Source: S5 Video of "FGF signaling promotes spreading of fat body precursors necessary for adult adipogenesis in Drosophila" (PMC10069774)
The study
The authors film adult fat body (adipose tissue) precursors in the abdomen of living Drosophila pupae during metamorphosis, and test what FGF signalling does in these cells.

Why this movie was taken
It compares precursors in which the FGF receptor Heartless (Htl) is disturbed in opposite ways. The file has parts identified by on-screen titles: htlDN (dominant negative Htl, loss of signalling) is in the first frame and htlCA (constitutively active Htl, excess signalling) in the last. OK6-GAL4 drives both the Htl form and GFP (white) in the precursors. Left panel: side view of the abdomen, dorsal up, anterior left, each image a maximum projection of 60 confocal sections. Right panel, "Cell trajectories": computer tracking of the cells, with dots for tracked cells and lines for their paths; the meaning of the line colours is not stated. Stacks were taken every 4 min, from 48 to 58 h after puparium formation (APF) for each genotype, so the printed clock should restart at the second part. No scale bar is visible in the frames supplied.

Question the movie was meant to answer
How do the precursors move, and how do their positions and number change over time, in each of the two conditions?

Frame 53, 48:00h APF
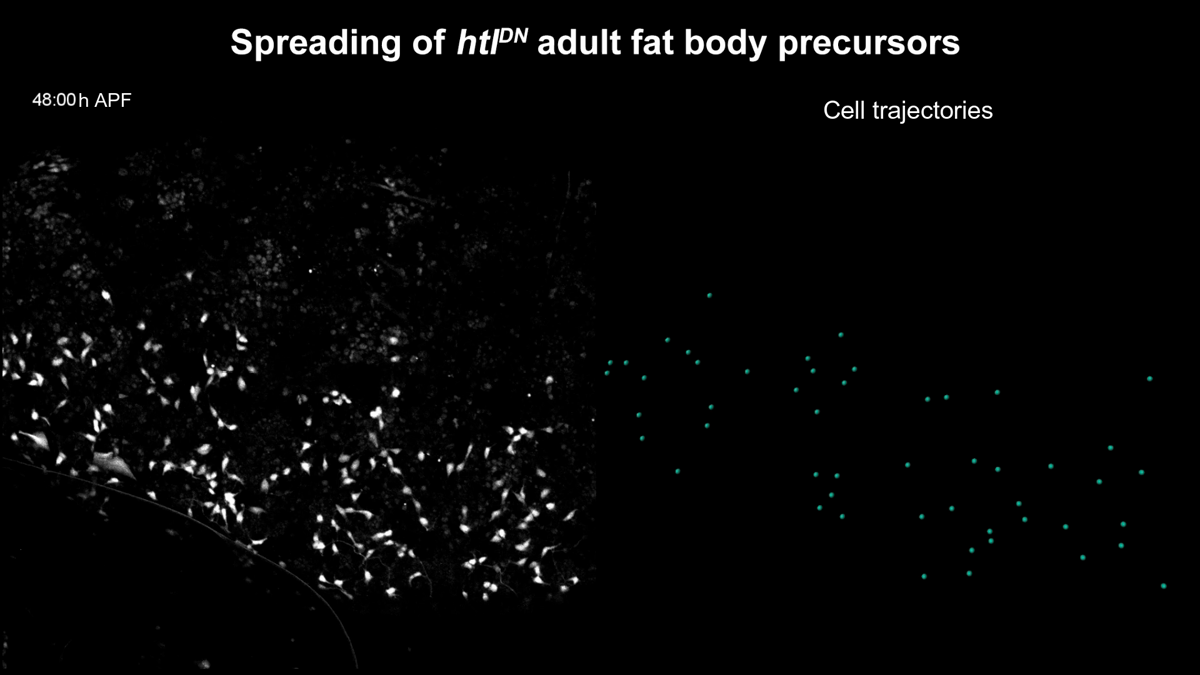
The adult fat body, the fly's main adipose tissue, is being built anew inside the pupal abdomen from scattered mesenchymal precursors, while larval fat cells are dismantled. These precursors must spread beneath the body wall and multiply before they can join into a continuous fat layer. Heartless is a receptor tyrosine kinase; in other *Drosophila* mesoderm, its ligands Pyramus and Thisbe promote cell spreading, acting partly through Ras/MAPK. Here dominant-negative Heartless should blunt the precursors' response to FGF, largely within the cells themselves, so the movie tests how far they spread and how many there are without full signalling.

At 48 h APF, the GFP-expressing precursors are numerous but unevenly placed: they occupy the ventral and lateral abdomen, while the dorsal region holds almost none, only dim granular signal that probably comes from other tissue or autofluorescence. Most are separate, and many are spindle-shaped or carry thin processes, as motile mesenchymal cells do, so reduced FGF signalling has not abolished their polarised shape. A few much larger labelled cells at the ventral edge are probably another cell type. The tracking follows only a subset of the precursors and has no paths yet, so movement and any defect in it remain to be seen.

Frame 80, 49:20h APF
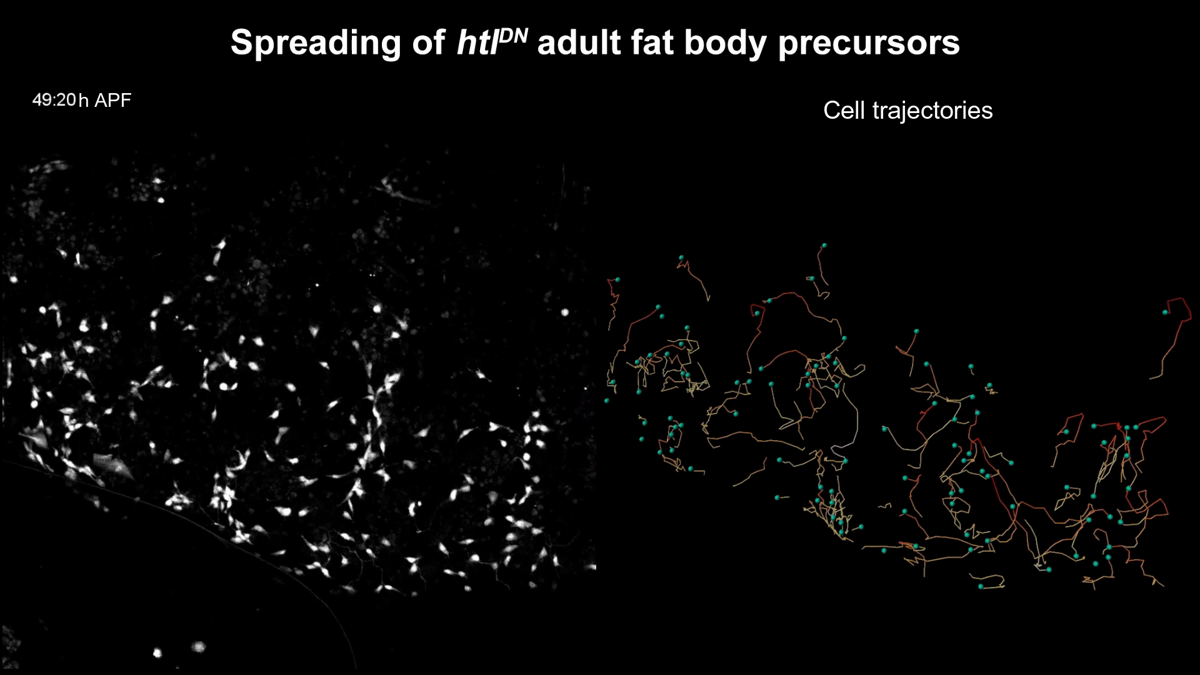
The htlDN precursors are clearly motile: blunting FGF reception has not stopped them crawling. In 80 min many travel several cell lengths, while the large ventral cell stays put, so this is active migration rather than tissue drift and supports its being another cell type. The paths bend, loop and double back in varied directions, with only a modest net dorsal gain. A few scouts enter the sparse dorsal territory, but most of the population remains ventrolateral.

The cells also redistribute, gathering into loose dorsoventral files with cell-poor patches between them, most clearly mid-abdomen. The files' spacing suggests guidance by a repeated structure, such as segment borders or muscles, though attraction between cells could also contribute.

Some precursors round up brightly and round pairs appear, probably dividing cells, although dying cells can also round. The growing number of tracked dots cannot by itself show proliferation, because tracking started with only a subset. Whether migration is impaired needs the comparison with htlCA, and ideally a control.

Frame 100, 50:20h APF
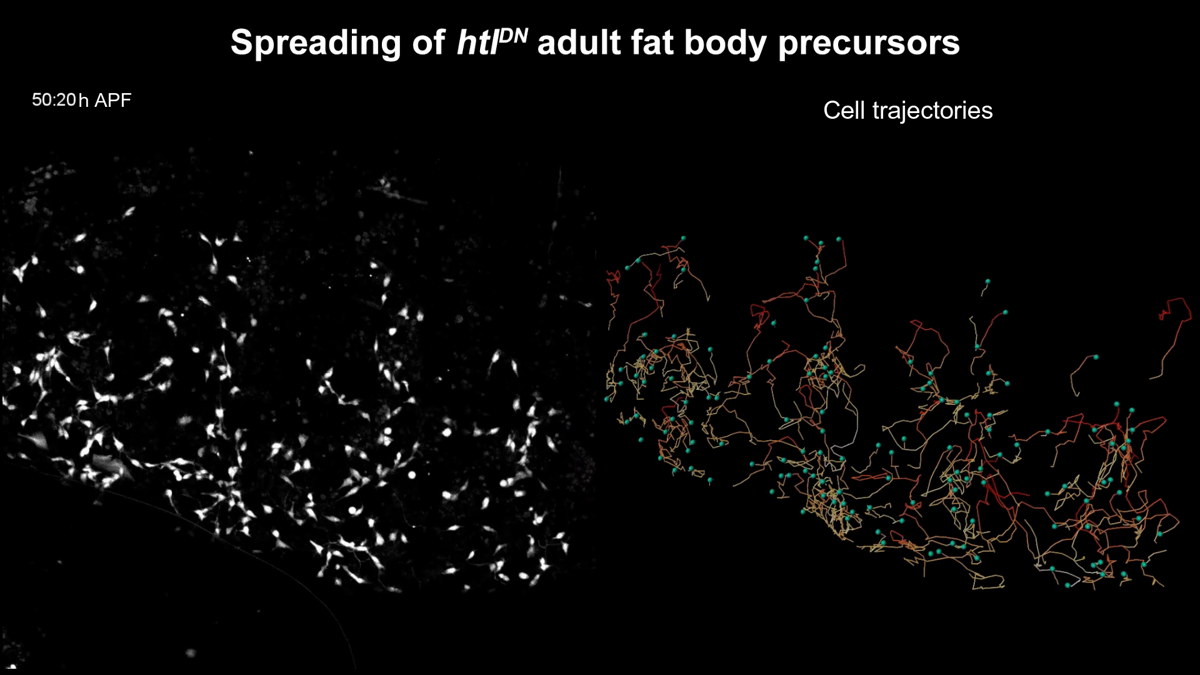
The htlDN precursors keep crawling, but most of the movement is local reshuffling. Paths have lengthened into dense loops within each group, while the dorsal limit has advanced only slightly. More cells have joined the scouts at the dorsal ends of the two more anterior files, yet most of the dorsal abdomen is still empty.

The files are places rather than fixed chains. The dense mid-abdominal strand has loosened, the file anterior to it has filled into a longer column, and star-like clusters form and disperse within tens of minutes. Constant cell exchange at roughly stable, regularly spaced positions favours a repeated guiding substrate, with brief, reversible cell contacts on top; lasting adhesion alone would not give this.

At the dorsal tip of the anterior column, one precursor rounds up by 49:40, appears as a close pair by 50:00, then is replaced by spindle-shaped cells. This is probably mitosis followed by respreading, suggesting that some htlDN precursors still divide, though not whether they do so at a normal rate.

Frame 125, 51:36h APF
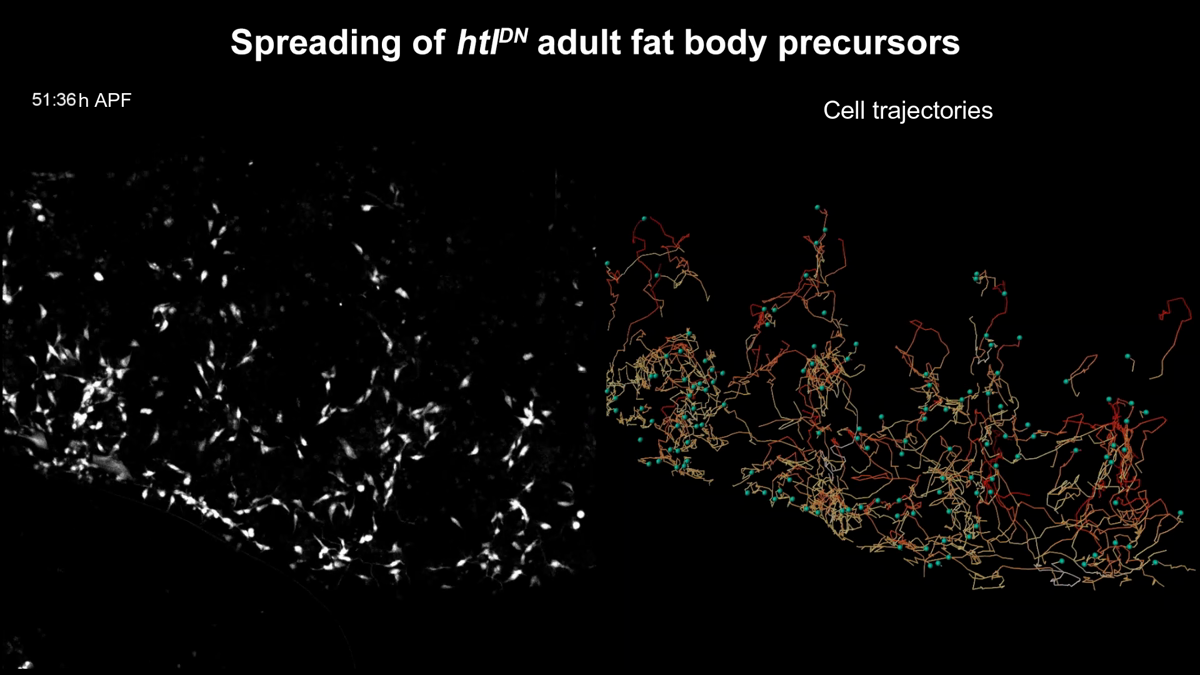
The htlDN precursors keep cycling between gathering and dispersing, with little net dorsal gain. Around 50:32 to 50:44, cells in the second file from the anterior pack into a nearly continuous strand. By about 51:12 they have drawn into a star-like knot, and by 51:36 they are mostly separate again. Meanwhile a dense group builds more anteriorly, dorsal to the stationary large cell, and precursors line up along the ventral margin, leaving sparser ground behind that row. Part of this line may be foreshortening where the body curves away.

Such fast reversals at recurring sites fit weak, short-lived adhesion on a shared guiding substrate. Cells may attract one another and then repel on contact, but the movie cannot test this.

The leading scout of the second file gains a little dorsal ground by about 50:44, and that path then hardly extends. These cells therefore seem to lack sustained outward bias rather than motility. Whether reduced FGF input causes this still needs a control.

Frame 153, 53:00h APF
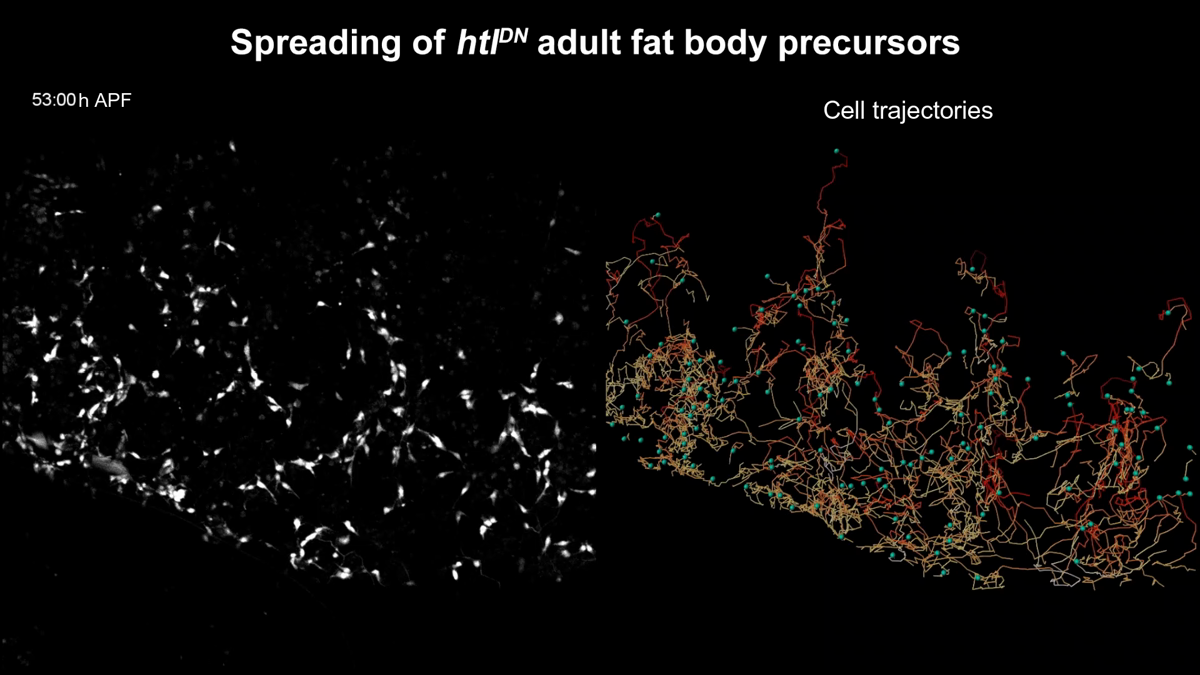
The htlDN precursors are still exchanging neighbours faster than they gain territory, but one scout shows that directed dorsal travel remains possible. After its pause, the leader of the second file advances well beyond its neighbours, mostly by about 52:16 and then more slowly. No column follows it, so strong outward bias is rare here. The rest of the population creeps slightly dorsally: the lateral abdomen holds its numbers while the ventral abdomen begins to thin.

Ventrally, the marginal row breaks up. Some of its cells draw into a compact clump by about 52:16, and a ring-like group forms at the mid-abdominal margin by 52:32, leaving a sparse gap between them. By 53:00 a new oblique strand runs from the ventral region toward the mid-abdominal file, while the dense anterior group has loosened. So the ventral alignment was a passing arrangement, not just foreshortening.

Several strands now curve around empty patches, perhaps because unlabelled tissue there obstructs or repels the cells. No clear rise in cell number is visible.

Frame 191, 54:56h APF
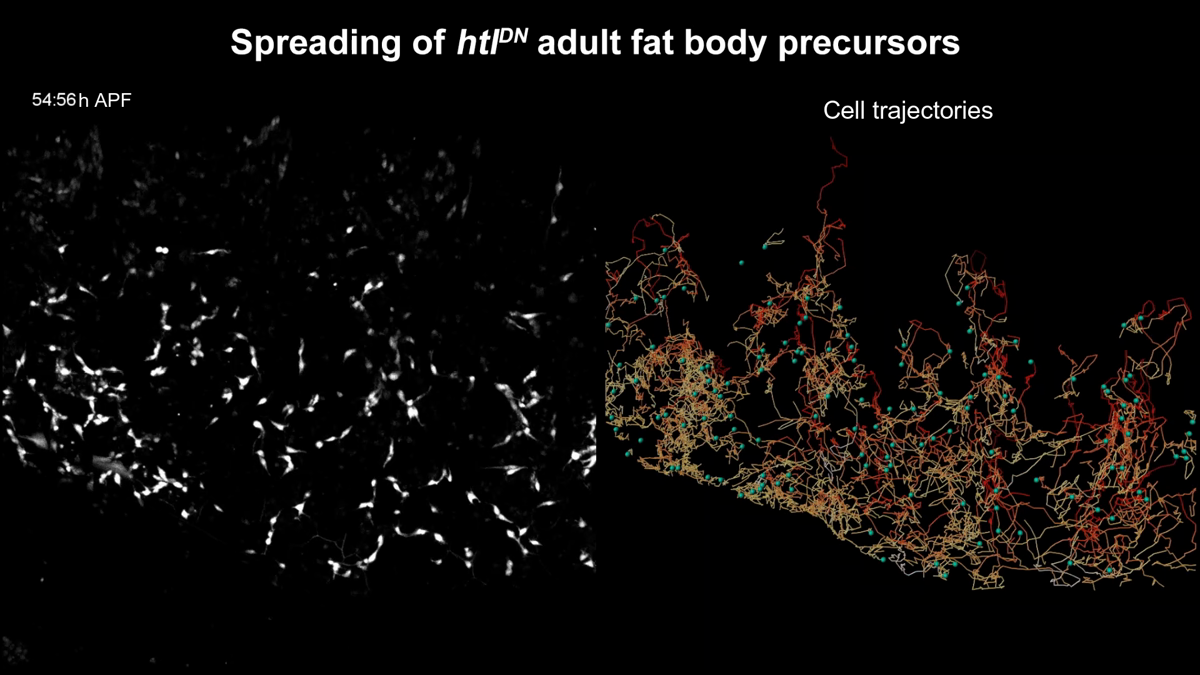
The htlDN precursors still crawl without gaining ground, and some now drop out of the layer. In an enlarged recording that matches the ventral mid-abdomen of this same pupa, which the authors label as detachment, marked precursors vanish at about 53:12 and 53:44 while neighbours stay bright. Low FGF input may therefore weaken attachment or survival; where the cells go cannot be seen here. The ventral abdomen keeps thinning while lateral numbers hold.

The oblique ventral strand comes apart by about 53:40, and by 54:56 several cells have linked into short curved chains near the ventral margin, fitting brief contacts rather than stable cohesion. Dorsally, the main front stalls. The leading scout's track extends only slightly before its marker disappears; it may have detached, left the imaged volume, dimmed or died. Faint streaky signal that spreads dorsally is untracked and probably another tissue.

An anterodorsal precursor rounds up shortly before 54:56, then becomes a pair, a clear sign of division. A posterior pair at 53:56 is less certain, since two touching cells were there at 53:40.

A thin branched process near the ventral margin keeps its place while precursors pass, and is probably a neuron, since OK6-GAL4 is also used as a motor-neuron driver.

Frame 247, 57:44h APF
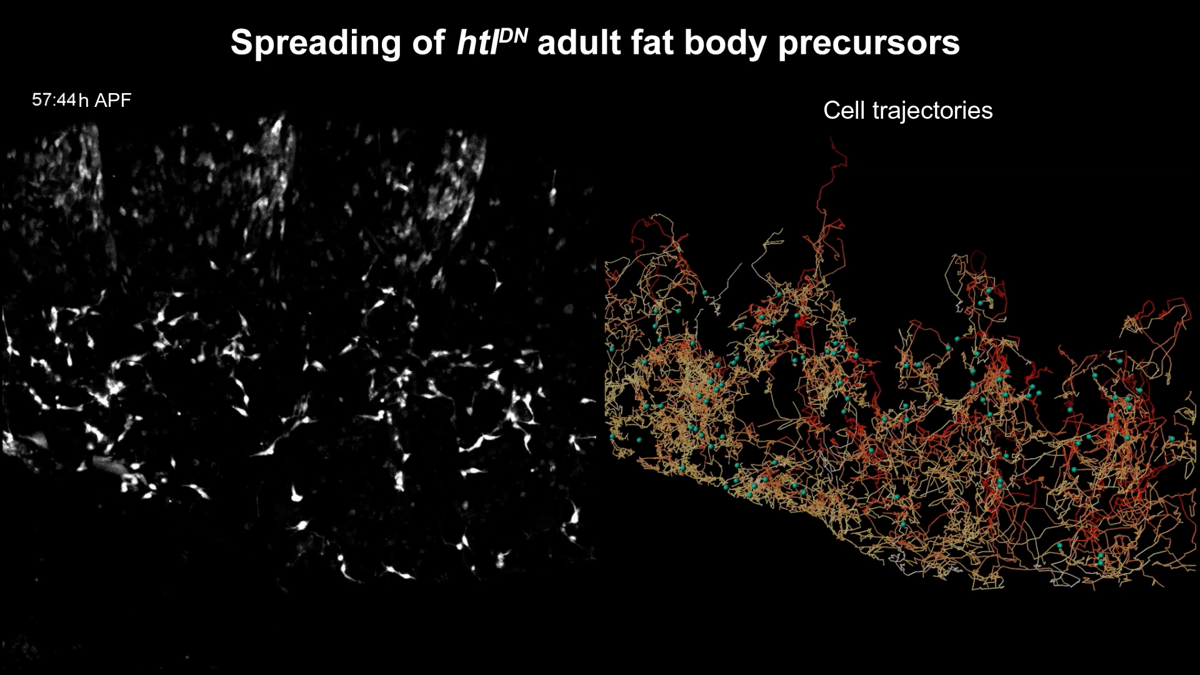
The htlDN population is thinning from its ventral side rather than filling the abdomen. The loss began earlier and now becomes obvious: by 57:44 about half the ventral cells present near 55:00 are gone, while lateral numbers stay roughly level and tracked dots fall from about 130 to 96. The cells are not retreating ventrally, since their net dorsoventral movement is close to zero; the front stands still while the most dorsal scouts disappear.

Detachment contributes: in the enlarged view of this pupa, two more precursors that have met in the ventral mid-abdomen disappear within minutes of each other at about 55:10. Death or exit from the imaged volume may account for others. General bleaching is less likely, because other labelled tissue brightens. Any divisions therefore fail to offset the losses.

The remaining precursors still crawl, and many are stretched, with long processes. One clump anterior to the stationary large cell holds its place from about 56:20 to 57:44, so some contacts or attractive sites outlast the earlier brief gatherings, although its membership may change.

The dim dorsal signal strengthens in place into segmentally repeated bands without matching tracks. It probably marks epidermis, oenocytes or developing muscle rather than arriving precursors.

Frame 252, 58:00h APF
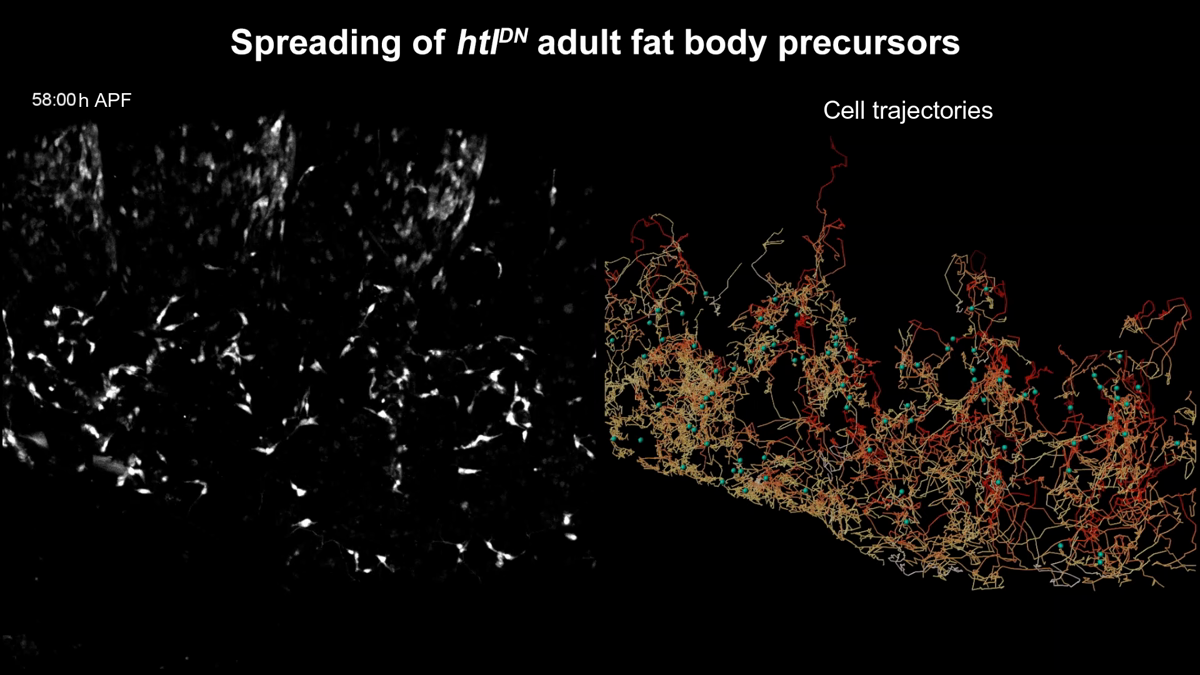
The htlDN precursors end their recording as a sparse ventrolateral network that is still active but not advancing. In these last 16 minutes most cells shift by about a body length or less, too short an interval to say that they have slowed. They extend, bend and retract processes: along the ventral margin, stretched cells shorten and regroup, while two cell bodies in the mid-abdomen stay linked by one long process throughout. This link may be a contact between neighbours or the drawn-out body of a single cell.

At the ventral end of the mid-abdominal file, a bright clump dims and narrows into ragged pieces. Its cells may be dispersing, leaving the focal volume or dying; the movie cannot separate these.

By 58 h APF, reduced Heartless signalling has left motile cells that do not cover the dorsal abdomen and have become fewer in view. This suggests that FGF input supports effective spreading and cell number more than crawling itself, with htlCA as the next comparison.

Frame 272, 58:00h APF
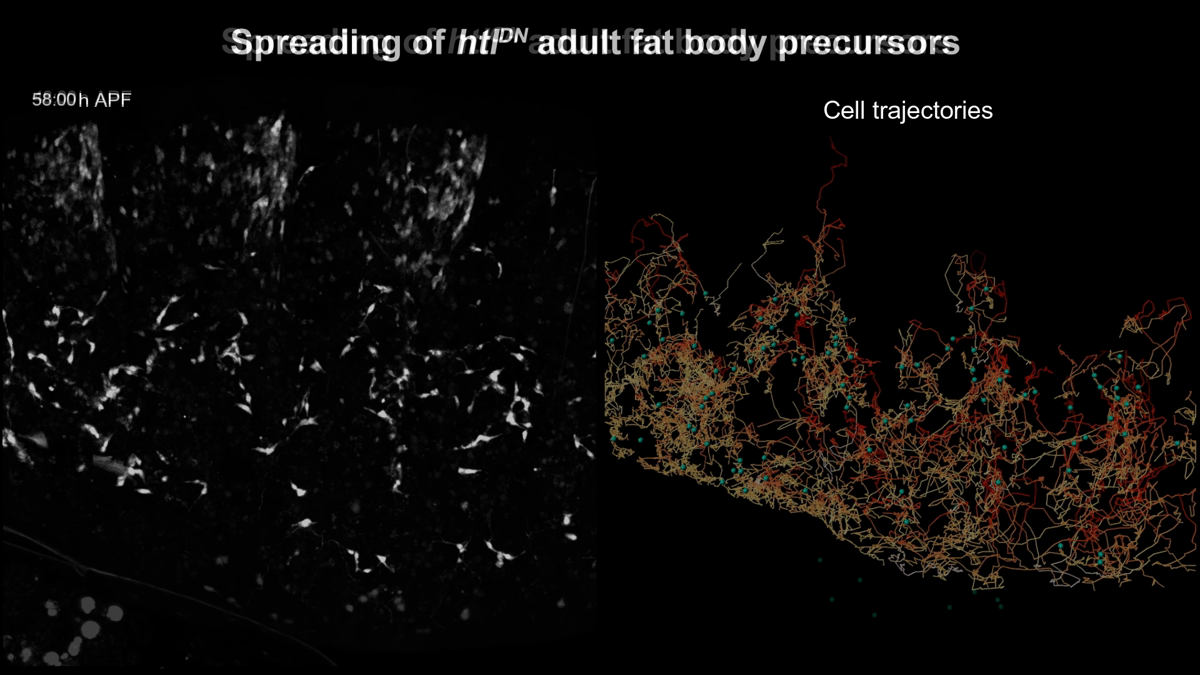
The htlDN precursors show no new behaviour here: the recording is held at 58:00 h, so their stillness is not an arrest of migration. The large round bodies and thin line emerging anteroventrally, and the faint tracked dots beyond the old ventral limit, belong to the htlCA animal fading in. They are neither late fat cells nor htlDN precursors breaking out of their territory.

The held tracks summarise ten hours of loss of signalling. Paths are densely tangled ventrolaterally and rise dorsally only in a few roughly regularly spaced peaks, with one long solitary excursion. Several mid-abdominal patches remain almost uncrossed although precursors crawled all around them. This strengthens the idea that local tissue obstructs, repels or fails to support these cells, although incomplete tracking could contribute. If excess FGF signalling promotes spreading, htlCA precursors might cover such gaps and dorsal ground, but the overlap is too faint to judge.

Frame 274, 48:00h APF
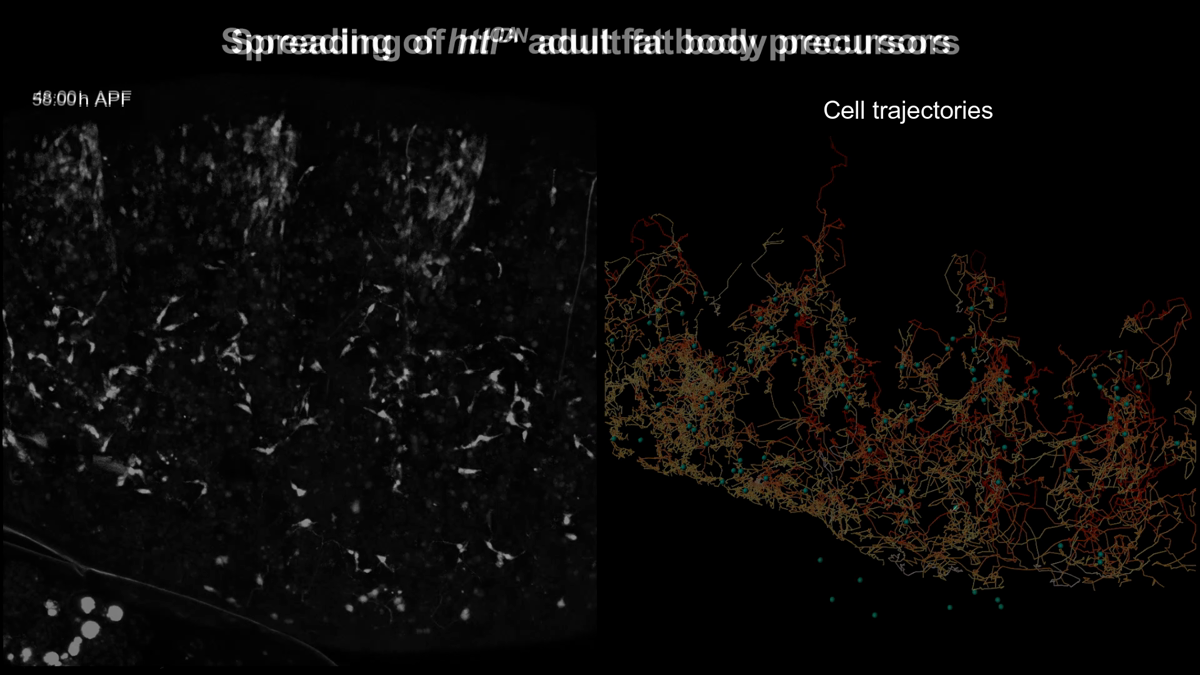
No biological time links these two views: the recording switches to another pupa, ten hours younger. The thinning htlDN network is only fading, not dying, and its tracks are not retracting.

The htlCA animal starts with at least some precursors far ventral. Several small, compact GFP-positive cells brighten there, and their positions match the tracked dots beyond the htlDN paths, so these dots probably mark real precursors. They do not show that excess FGF signalling drove cells ventrally, because this is a starting position and the two animals may lie at different angles. Dorsal and lateral htlCA cells cannot yet be separated from the lingering htlDN image, nor can total numbers be compared.

The large round bodies anteroventrally are bigger and smoother than the precursors and are probably another cell type, perhaps remaining larval fat cells. Constitutively active Heartless should signal without ligand, so the coming frames can test whether uniform activation improves spreading or removes directional information.

